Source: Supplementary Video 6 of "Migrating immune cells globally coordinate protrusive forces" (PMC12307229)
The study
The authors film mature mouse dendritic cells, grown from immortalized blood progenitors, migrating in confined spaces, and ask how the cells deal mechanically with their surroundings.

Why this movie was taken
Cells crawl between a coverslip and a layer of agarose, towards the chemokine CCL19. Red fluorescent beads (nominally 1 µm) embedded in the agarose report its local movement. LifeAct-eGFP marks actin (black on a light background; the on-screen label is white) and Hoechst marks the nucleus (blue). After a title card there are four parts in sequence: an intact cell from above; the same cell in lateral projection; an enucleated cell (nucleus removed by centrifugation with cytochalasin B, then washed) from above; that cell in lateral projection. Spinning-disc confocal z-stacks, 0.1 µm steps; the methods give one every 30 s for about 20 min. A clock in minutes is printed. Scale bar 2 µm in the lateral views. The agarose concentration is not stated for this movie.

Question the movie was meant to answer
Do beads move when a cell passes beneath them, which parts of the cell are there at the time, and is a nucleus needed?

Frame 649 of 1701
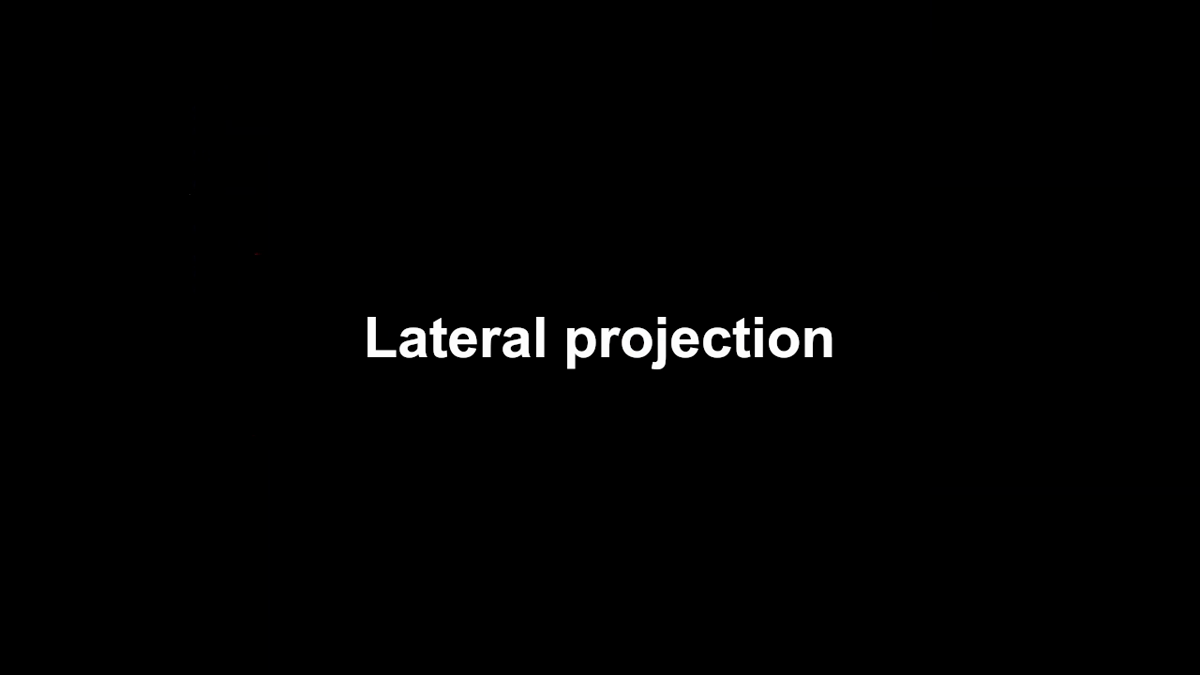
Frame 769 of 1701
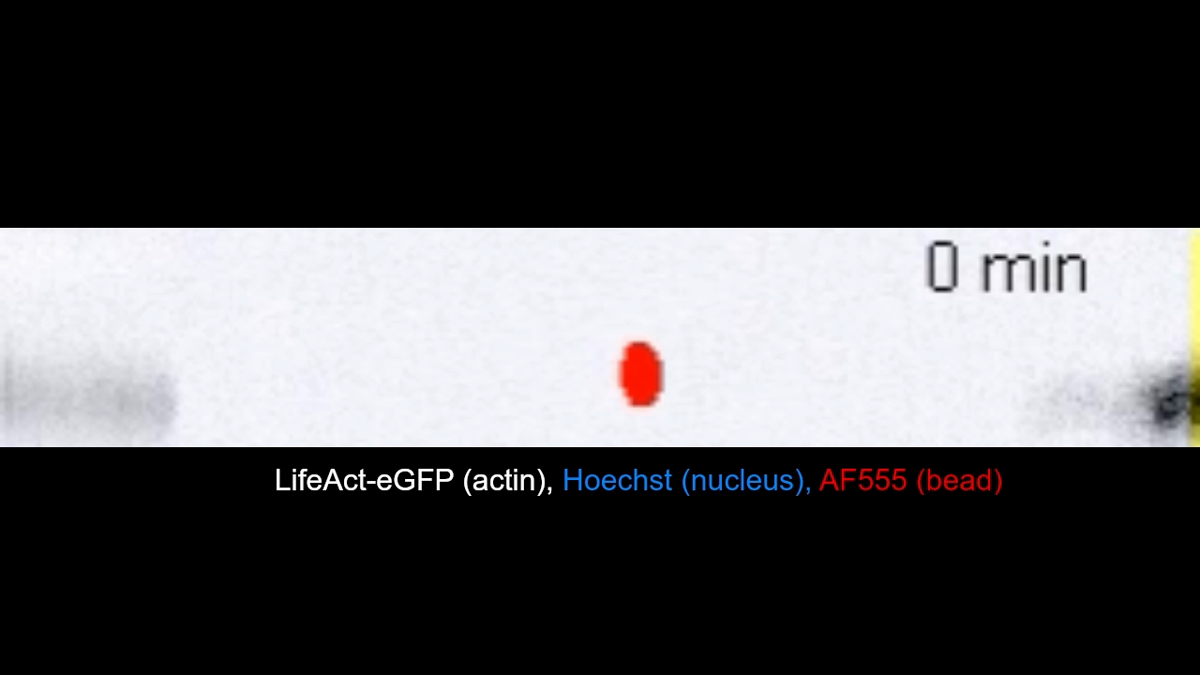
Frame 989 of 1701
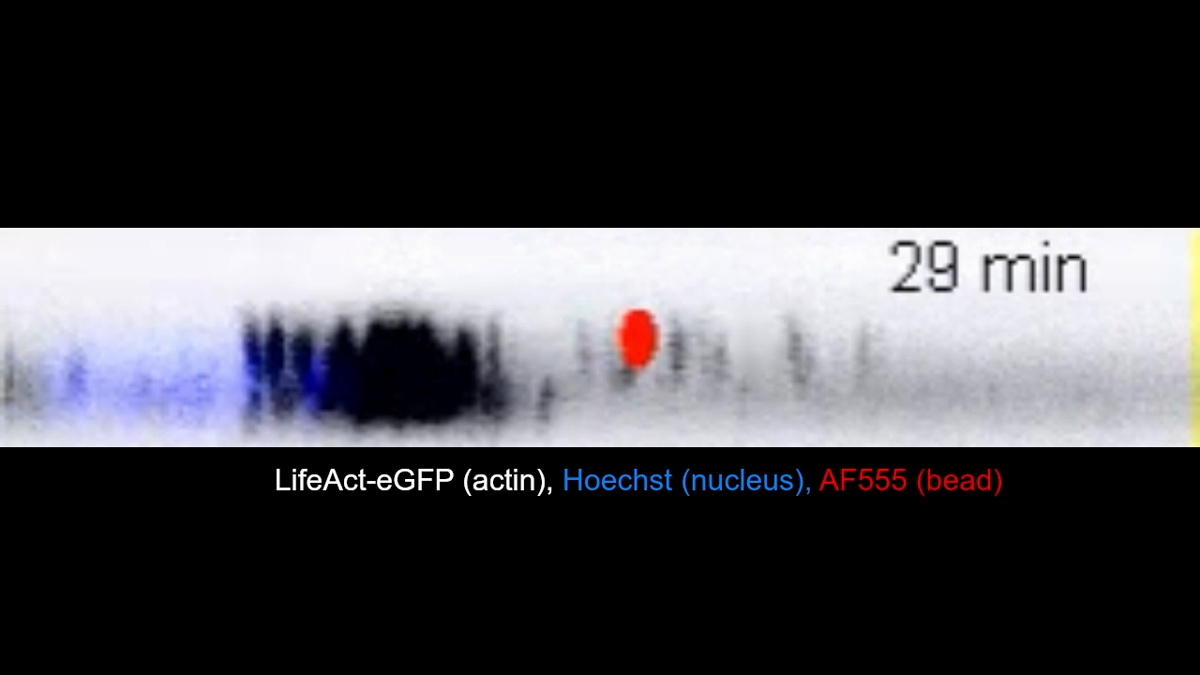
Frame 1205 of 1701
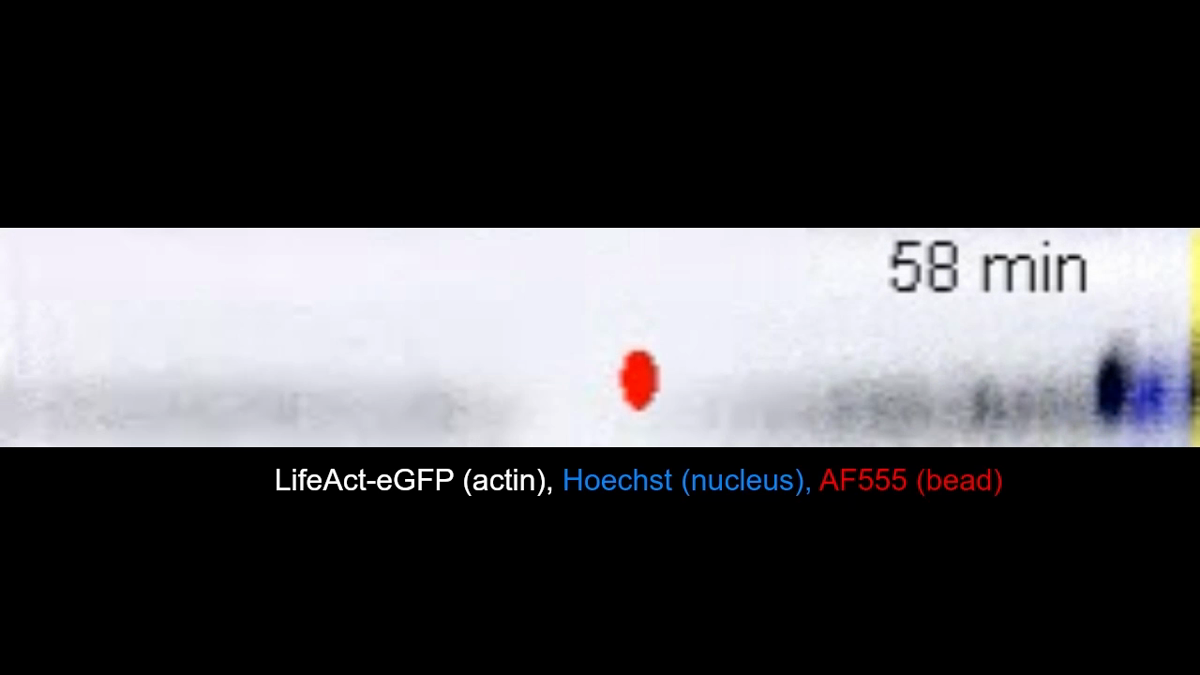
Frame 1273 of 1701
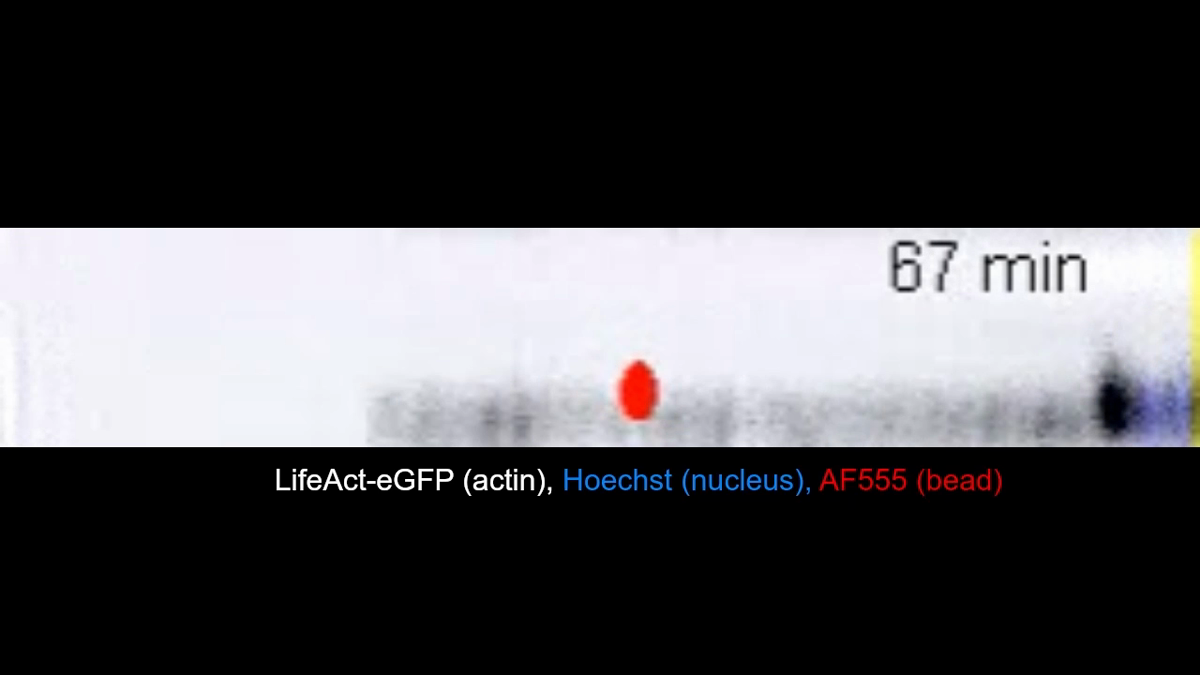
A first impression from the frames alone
A belt of actin columns travels at a roughly constant lead ahead of the pool. Seen: LifeAct puncta occupy a zone extending roughly 10-14 µm ahead of the pool. The zone keeps about this length while the cell advances and often ends abruptly, with a dark column at its front; the lamellipodium beyond it is smooth. The puncta sit high, facing the gel, and much of the bead's lift occurs as this zone reaches it. Inference: this may be a separate load-bearing compartment in which foci form once gel curvature or compression passes a threshold, with the pool forming where foci crowd together. Established: WASp-dependent foci at compressed sites are known in other leukocytes. A travelling belt with a sharp front would imply mechanical or membrane-curvature triggering at a defined distance from the body.

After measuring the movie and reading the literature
Brief actin dots precede the central pool
In one filmed dendritic cell squeezing under agarose, small brief actin dots lie up to about 12 µm ahead of its dense actin core, and the zone of dots moves forward with the core although the dots themselves seem to hold still.

Limits first. This is one intact cell and one bead. The tests that the mechanical reading needs (gel height at many points, WASp loss, softer gel, faster imaging) cannot be run on these movies. Two checks went against it: Video 3 does not keep the foci at a set distance from the pool, and about half of the bead's lift comes before the foci do.

What is seen: in the side view, dark actin dots lie ahead of the central pool, mostly high in the cell. Their density is even for about 10 µm, fades between 10 and 14 µm and then falls to detector background, which is tenfold lower than inside the zone. The outermost dot advances one for one with the pool over 17-18 usable frames, with a mean lead of 10-14 µm that depends on threshold and scatters by 2-4 µm. From above there is no belt, only a scatter ahead of and beside the pool, and its extent shrinks somewhat with time. The dark column at the front is one dot, or several in turn, near one position.

Do the dots ride with the cell? Probably not. Over 21 frame pairs the pattern matches best at zero shift (0.46) and not at the pool's step (-0.02). Frame-to-frame tracking adds little, because at this density about 40% of links would arise by chance and 46 of 80 tracks last one frame.

The bead rose 0.40 µm under plain lamellipodium, reached 0.82 before the zone and 1.51 as it passed, dipped to 1.14, and rose again to 1.55 with the pool. The zone's share cannot be fixed, and an elastic gel lifted by the body behind would look similar. A Dock8-/- bead and the enucleated cell's bead also move without a visible zone.

The paper reports that the periphery displaces beads too, and plots early rises. A referee raised lift before the pool and the authors accepted it for that example. I did not find the foci zone described, but Fig. 4 and Extended Data Fig. 4, which show the assay in Dock8-/- cells, stayed unopened. The nearest paper I opened describes stationary, front-biased, Cdc42-zoned WASP puncta in neutrophils under agarose. The authors' own patch paper could not be opened.

I conclude that these are most likely actin patches of a known kind. What is left as new is a measured lead on the pool and a high position, in one dendritic cell; cause and load-bearing are untested. The clocks of the two views disagree threefold, so times are in frames.

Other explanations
1. Mechanical or curvature threshold at a set distance from the body. For: foci start roughly where lift steepens (frames 943-973). Against: 2 of 2 PEG cells in Video 3 have dots far from the pool and near the edge; gel height is known at one bead only. Untested; 0.2.
2. The pool forms by crowding of foci. For: the pool appears to overrun them. Against: it is already dense on entry and no accretion was measured; DOCK8 is needed for the pool. Untested; 0.15.
3. Separate load-bearing compartment. For: a rise of about 0.7 µm as the zone passes. Against: about half the lift precedes it, a second rise of about 0.4 µm comes with the pool, the Dock8-/- and enucleated beads move without visible foci, and an elastic gel spreads the body's lift ahead of it. 0.15.
4. Podosomes on the coverslip. Against: most foci are high. 0.1.
5. Noise, vesicles or compression blocks. Against: seen in both views, tenfold lower count in control frames. Compression could add to zero-shift matching, although the pool visibly moves between the same frames. 0.05.
Not mutually exclusive.

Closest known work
PMC8719638 (opened by keyword), nearest paper opened: WASP in neutrophil-like HL-60 cells under agarose. Same: front-half puncta apart from the edge, stationary relative to the coverslip while the cell moves, in a Cdc42-set permissive zone, curvature-sensitive. Differs: ventral TIRF, WASP not actin, stationarity needs adhesion, no central pool, no bead lift. What is left as new: in one dendritic cell, a measured lead on the pool and the high position of the foci.
PMC8751638 (Gaertner 2022; tried, not available): title says WASp triggers mechanosensitive actin patches; probably the direct precedent, unread, and may remove the remaining novelty.
PMC12889812 (preprint, opened by keyword): zebrafish neutrophils with both central actin and front foci; the foci there serve E-cadherin traction.
PMC12307229 (source, opened): pool and bead lift.

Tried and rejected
Sharp belt front (graded mean density; top-view scatter). Foci carried with the cell (lag test). Fixed distance from the pool as a general rule (Video 3). Lift caused only by foci (about half precedes them; second rise with the pool). My own earlier wording that almost no lift came with the pool is withdrawn: the bead dips to 1.14 and rises to 1.55 µm as it arrives. Track lifetimes as proof of fixity withdrawn (chance linking). Farthest-focus hits near x 1179 were an edge-strip artefact (removed). The scale-bar reading in a check included the black border; corrected in a check. Fixed debris in the enucleated view must not be counted as foci.

